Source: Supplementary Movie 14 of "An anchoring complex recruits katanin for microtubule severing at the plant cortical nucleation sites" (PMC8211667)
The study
The authors use live confocal imaging and mutants of Arabidopsis thaliana to ask how the microtubule-severing enzyme katanin, and two proteins called Msd1 and Wdr8, relate to places where new microtubules form on existing ones at the cell cortex.

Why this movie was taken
It is the wild-type case, to be compared with a similar movie of the wdr8 mutant. The view is a small area of cortex in a cotyledon pavement cell. Green is mCherry-TUB6 (microtubules); magenta is GFP-KTN1 (katanin p60 catalytic subunit, carried in a ktn1-2 background and treated as wild type); overlap looks white. Single panel, frames 2 s apart, printed clock from -70 s to 222 s; the authors set 0 s at a microtubule nucleation event. In the matching figure, arrowheads point out sites scored for GFP-KTN1, and yellow and white arrows mark plus and minus ends of daughter microtubules. Scale bar 2 µm.

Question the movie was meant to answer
Where and when is katanin signal seen relative to a newly formed microtubule, and how does that microtubule behave over time?

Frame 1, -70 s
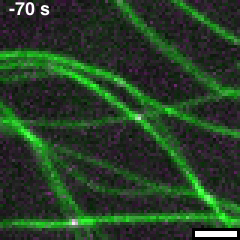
The cortex of this pavement cell holds a centrosome-free microtubule array pressed against the plasma membrane. From other work, γ-tubulin complexes dock on the sides of existing microtubules and start daughters there, either as branches at about 40° or parallel to the mother. Katanin, whose p60 subunit KTN1 is the ATPase that cuts the lattice, can then free the daughter at its minus end, letting it move away by treadmilling. Katanin also cuts where microtubules cross. Msd1 and Wdr8 are associated with the minus-end side of this system, and the wild-type cell here is the reference for asking whether KTN1 reaches nucleation sites differently without Wdr8.

At 70 s before the scored nucleation, the array is already established. Strong mCherry-TUB6 tracks are probably bundles, while the faint ones linking them are probably single microtubules or small groups. GFP-KTN1 is concentrated in only a few spots. The clearest two sit on microtubules, one where a faint microtubule meets a bright track and one where a descending bundle joins a transverse one. Such places suit crossover severing, but a nucleation site could lie there too, and one frame shows neither cutting nor polarity. Scattered single-pixel GFP signal off the microtubules is indistinguishable from noise.

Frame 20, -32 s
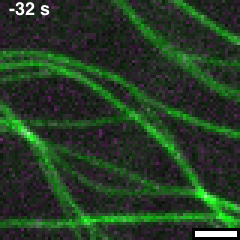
Katanin occupies two crossovers in this array, but the polymer lost around them shrinks toward these sites from elsewhere, so no cut there is shown. KTN1 stays on the crossing of the faint microtubule from -70 to -40 s, flickering but about as bright at -42 s as at -50 s, and is gone at -38 s. The arm of that microtubule beyond the crossing is lost earlier, between about -46 and -42 s, while KTN1 is still present. It shortens about 2 µm inward from its far end, which fits plus-end catastrophe better than a cut at the crossing.

KTN1 leaves as another end arrives. From about -57 s a shrinking end runs up the descending bundle at roughly 20 µm/min, reaches the crossing at about -38 s and continues along the inner strand. Loss of one of the crossing microtubules could therefore have removed katanin's site. The outer strand of the upper bundle also dims progressively toward the junction, reaching it near -36 s.

At the lower junction KTN1 persists to -46 s and is gone by -44 s. The transverse bundle on that side dims from about -44 to -36 s, again with the loss running toward the junction, at about 17 µm/min.

Elsewhere, a microtubule grows into view and joins a bundle at a shallow angle by about -38 s, probably by zippering.

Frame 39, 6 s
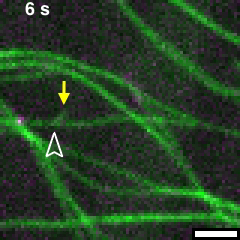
The mother microtubule starts a daughter in this interval, and it is a branch. By 6 s a faint stub about 0.7 µm long rises at roughly 50° from the side of the weak transverse microtubule, where nothing projected at -6 s. The arrow marks its growing plus end, so the minus end is presumably still held at the base by a γ-tubulin complex, which is not labelled here.

KTN1 is not detectable above noise at that base. Its bright spot at 0 and 6 s lies about 1.6 µm away, where the mother meets the neighbouring bundle, and so probably relates to that junction. Nucleation thus precedes any clear katanin signal here.

Around it the array turns over. The outer arm of the upper bundle shortens away from the crossing between about -26 and -6 s, probably by depolymerisation. The descending bundle thins, while a brighter segment extends from its lower junction along a fainter transverse track, probably polymer growing along existing microtubules.

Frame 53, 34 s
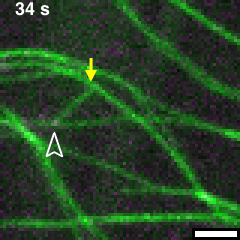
The daughter grows steadily while its base stays on the mother, and a faint KTN1 signal flickers at that base. Between 6 and 34 s the branch lengthens from about 0.8 to 2.5 µm, roughly 3.5 µm/min, a usual rate for cortical plus ends. Its tip meets the upper bundle at about 30 to 34 s; whether it will cross, bundle or shrink is not yet clear.

KTN1 is absent from the base through 22 s, appears at 24 s, is lost at 26 to 28 s and returns weakly from 30 to 34 s. The same position along the mother is quiet on either side, so this is probably brief binding after nucleation rather than noise. The authors nevertheless mark the site as empty with an open arrowhead, and the signal is too weak and short to count as stable recruitment. No release occurs.

KTN1 also flares at the lower junction of the descending bundle from 24 to 32 s and weakens by 34 s, without an obvious break. Nearby, a faint microtubule shrinks rapidly back from about 20 s, resembling depolymerisation after catastrophe.

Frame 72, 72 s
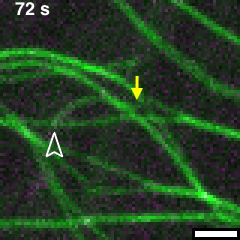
The daughter survives its encounter with the upper bundle by turning onto it rather than crossing. Its tracked plus end advances at a little over 3 µm/min along the bundle until about 70 s, then seems to jump forward as it nears the junction, where neighbouring polymer makes the tip hard to separate. Its free portion meanwhile bends into an arch and the contact shifts in the same direction. That fits zippering by crosslinkers such as MAP65, not labelled here. Bundling is usual below about 40° and crossing or catastrophe at steeper encounters [PMC4715342]; the bending probably eases the angle.

The base stays fixed to the mother. KTN1 is near noise there around 46 to 52 s, is weakly present from 54 to 60 s, clearest at 60 s, and falls close to noise again afterwards. The authors score the site as empty throughout, so these are at most brief, weak visits, and none detaches the daughter. KTN1 also flashes at other crossings around 54 s, without an obvious cut.

Bright segments lengthen along the outer strand from both sides of the junction, each at about 4 µm/min, and along a lower track, probably plus ends growing on existing microtubules.

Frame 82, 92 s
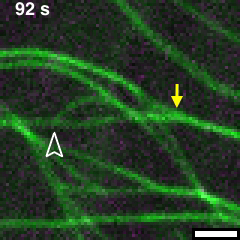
The daughter keeps growing while still anchored at its base, and its tracked plus end now leaves the descending bundle for the outer strand. Most of its advance comes before 80 s, faster than 10 µm/min from 72 to 78 s, which is implausible for this plus end and probably reflects an unresolved tip inside the junction. From 80 to 92 s it settles to about 3.5 µm/min. The junction brightens as it passes, probably with help from other ends growing there, including the outer strand's advancing segment. The arch still meets the mother, and KTN1 is not detectable at the base.

Beyond the junction, the descending bundle loses much of its polymer as a shrinking end runs up it from its lower end, from about 81 to 92 s, at just over 20 µm/min. That speed fits plus-end catastrophe. KTN1 flashes near the upper junction at 80 to 82 s, but the loss begins more than 4 µm away, so a cut at that spot did not start it. A weaker KTN1 signal lies at the lower end at about the same time; that signal comes and goes there without loss, so its role is open.

A lower track keeps lengthening toward the mother.

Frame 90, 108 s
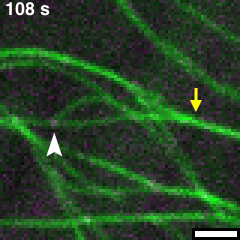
KTN1 returns to the daughter's base while the daughter is still attached to its mother. The signal is clear at 106 and 108 s, when the authors first score the site as KTN1-positive; a weaker one at 94 to 96 s had not persisted. The arch still reaches the mother, so this arrival has not yet produced a visible release. Meanwhile the tracked plus end advances about 0.9 µm in 16 s, near 3.5 µm/min, so any regulation at the base has not halted growth at the tip.

The shrinking end that ran up the descending bundle passes through the junction at about 96 s and continues along the inner strand, away from the junction, still at just over 20 µm/min. The unbroken path and speed suggest one long microtubule, or a few shrinking together, losing polymer from a plus end that faced the lower junction. Neither the junction nor the inner strand's contact with the daughter stops it.

The outer strand's bright segment also grows into the junction, and the lower track keeps lengthening toward the mother. KTN1 brightens at two lower junctions, again without a clear cut.

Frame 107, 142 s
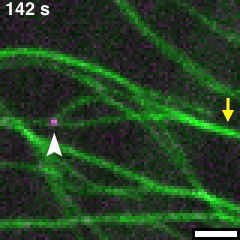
KTN1 now persists at the daughter's base and strengthens, but the daughter has not visibly left its mother. From 106 s the signal is above noise in every frame except 120 s; it flares at 126 s, varies, and by 142 s is about twice its level at 106 to 118 s. One missed frame does not show katanin leaving, so this looks like a small, fluctuating pool building up at one site rather than separate visits. The arch still leads into that spot, so any cut made by 142 s has not yet produced a visible gap. Free of catastrophe, the tracked plus end advances about 1.6 µm, a slower 2.8 µm/min, though neighbouring polymer blurs its tip.

A second end grows beside it, splaying slightly from the outer strand. On the inner strand, where polymer has just been lost, a dim front extends back from the junction past the daughter's contact at about 3 µm/min, probably a plus end growing opposite to the daughter.

The lower track joins the bundle beyond the mother by about 120 to 126 s, rather than the mother itself. Another microtubule grows in from outside and meets that bundle, whose lower continuation fades, probably by depolymerising.

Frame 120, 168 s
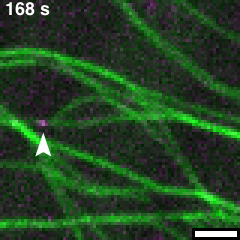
KTN1 reaches its highest level at the daughter's base and then shifts off it, which may be the first sign of separation. The signal is strong in every frame from 142 to 166 s, peaking near 152 s at about twice its level of half a minute earlier, with the arch still leading into it. At 168 s KTN1 lies about 0.5 µm away along the mother, on the side opposite the daughter, while the arch's lower end has hardly moved. That could be an early cut, with katanin staying on the mother side, or katanin shifting or binding anew. The mother is too faint there to decide, and the daughter's minus end has not yet clearly retreated.

The tracked plus end leaves the field after about 154 s without catastrophe, so its fate is unknown. The splayed neighbour also grows to the field's edge. On the inner strand two fronts approach each other: one enters from the far side by about 148 s and grows toward the junction at about 4 µm/min, while the dimmer one from the junction continues the other way. Opposed plus ends are thus probably sharing one track.

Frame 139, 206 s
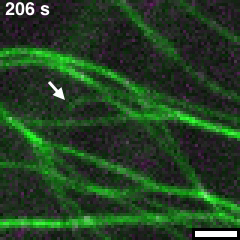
The daughter is now released, and its minus end retreats from the nucleation site. The displaced KTN1 spot remains on the mother at 170 s and is gone by 172 s, while a gap opens at the old base between about 170 and 174 s. The authors mark the free minus end from 170 s, and it withdraws about 1 µm along the arch by 206 s. Withdrawal is fastest until about 186 s, nearly 3 µm/min, then slows almost to a pause. The rest of the arch keeps its path, so the daughter is losing subunits from this end rather than sliding away.

The faint mother persists through the old base, which places the break at the daughter's foot. A minute of KTN1 there just before separation makes katanin severing the best explanation, though spontaneous detachment would look similar. This favours an early cut near 168 s. With its plus end last seen growing before leaving the field, the daughter probably now treadmills, but both ends cannot be followed together.

The inner strand's growing end advances further, at about 4 to 5 µm/min, toward the daughter's bundled stretch.

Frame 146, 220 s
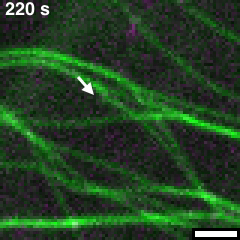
The released daughter loses the rest of its free arch, as minus-end shortening changes from a near pause to a fast run. The end barely moves until 210 s, then retreats about 1.3 µm to the bundle by 220 s, roughly 8 µm/min. Cortical minus ends usually shorten slowly, so a stabilising factor may have been lost there, though that is a guess. No KTN1 marks the retreating end, so repeated severing is not supported. The faint mother persists. The bundled part of the daughter cannot be separated from its neighbours, so treadmilling remains inferred.

A separate, much faster loss occurs below: a strand leaving the bundle beyond the mother shrinks about 5 µm away from it, mostly by 216 s, at over 20 µm/min. This is probably plus-end catastrophe of the track that grew to this bundle earlier; fainter polymer remains along its path. KTN1 flashes below the mother at 216 s and near a separate distant strand at 220 s are too brief to interpret.

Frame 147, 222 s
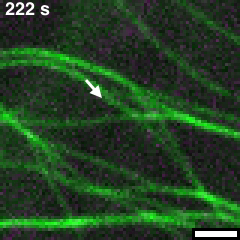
The daughter's released minus end is probably still shortening, now along the bundle it joined. The authors' marker for that end advances another 0.4 µm or so in 2 s, but the marker itself covers the strand there and no dimming is resolved ahead of it, so the loss cannot be checked and the rate is unreliable. No clear KTN1 signal sits at this end. The faint mother still crosses the old nucleation site.

The movie ends with one complete sequence: nucleation without detectable KTN1, faint and brief signals at the base between 24 and 96 s that the authors score as absent, nearly continuous KTN1 from 106 s that strengthens from 142 s, a shift off the base at 168 s, and a visible gap by about 174 s. Katanin is thus present for about a minute before release. The timing supports cutting at the daughter's foot, though it is correlation from one event. Whether Wdr8 sets that timing needs the mutant comparison.

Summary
The cortical array renews itself without a centrosome. From other work, γ-tubulin complexes start daughters on existing microtubules, and katanin can cut them free [PMC10095862]. Before 0 s, KTN1 sat at crossovers, but the nearby losses ran toward those sites from elsewhere, so they do not show severing there. A branch appeared by 6 s at roughly 50° to a faint mother, without detectable KTN1 at its base. It grew at about 3.5 µm/min, met a bundle at 30 to 34 s and joined it, probably by zippering, while its base stayed anchored. Faint KTN1 flickered at the base between 24 and 96 s. From 106 s KTN1 was there almost continuously, about twice as strong from 142 to 166 s. At 168 to 170 s it lay about 0.5 µm away along the mother, and by 172 s it had gone as a gap opened. The daughter's minus end then shortened, paused and ran back to the bundle by 220 s, while the mother persisted. The plus end was still growing when last followed, at about 154 s, so treadmilling is likely but not shown directly.

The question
Largely answered for this one event. KTN1 appears at the daughter's base after nucleation. None is clear to 22 s. The weak signals from 24 to 96 s lie above open arrowheads, which the authors use for absence, though they exceed noise elsewhere on the mother. Stable KTN1 begins at 106 s and lasts to 166 s, about a minute before release. The daughter grows throughout, bundles, then separates between about 168 and 174 s; its minus end shortens afterwards. The order supports severing at the daughter's foot, but no cut is resolved and one event cannot show causation. In the companion *wdr8* movie, KTN1 never becomes clear at the daughter's base, although it marks a crossover, and the daughter still detaches after about 260 s. That fits a need for Wdr8 to bring katanin to nucleation sites, and shows that detachment alone does not prove severing.

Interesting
1. KTN1 waits about a minute at the base and strengthens before release. Cutting may need enough katanin, or a later activation step. The long stay is clear; the earlier flickers are near noise. Measuring KTN1 residence and amount before release across many events, including an ATPase-dead KTN1, would test this.

2. The freed minus end shortens in phases: nearly 3 µm/min until about 186 s, almost a pause until 210 s, then about 8 µm/min. A minus-end stabiliser such as SPIRAL2 [PMC10756542] may have bound and then left. The phases are moderately certain, the cause a guess. Imaging labelled SPIRAL2 alongside tubulin, and repeating this in *spr2* mutants, would test it.

3. Shrinking ends run through crowded junctions without stopping. One travels up the descending bundle, through the junction and along the inner strand, about 11 µm at just over 20 µm/min between 81 and 113 s. An earlier one reaches a crossover just as KTN1 leaves it. The paths are clear; that losing a crossing microtubule displaces katanin is a guess. Timing KTN1 departure against passing ends at many crossovers would test it.

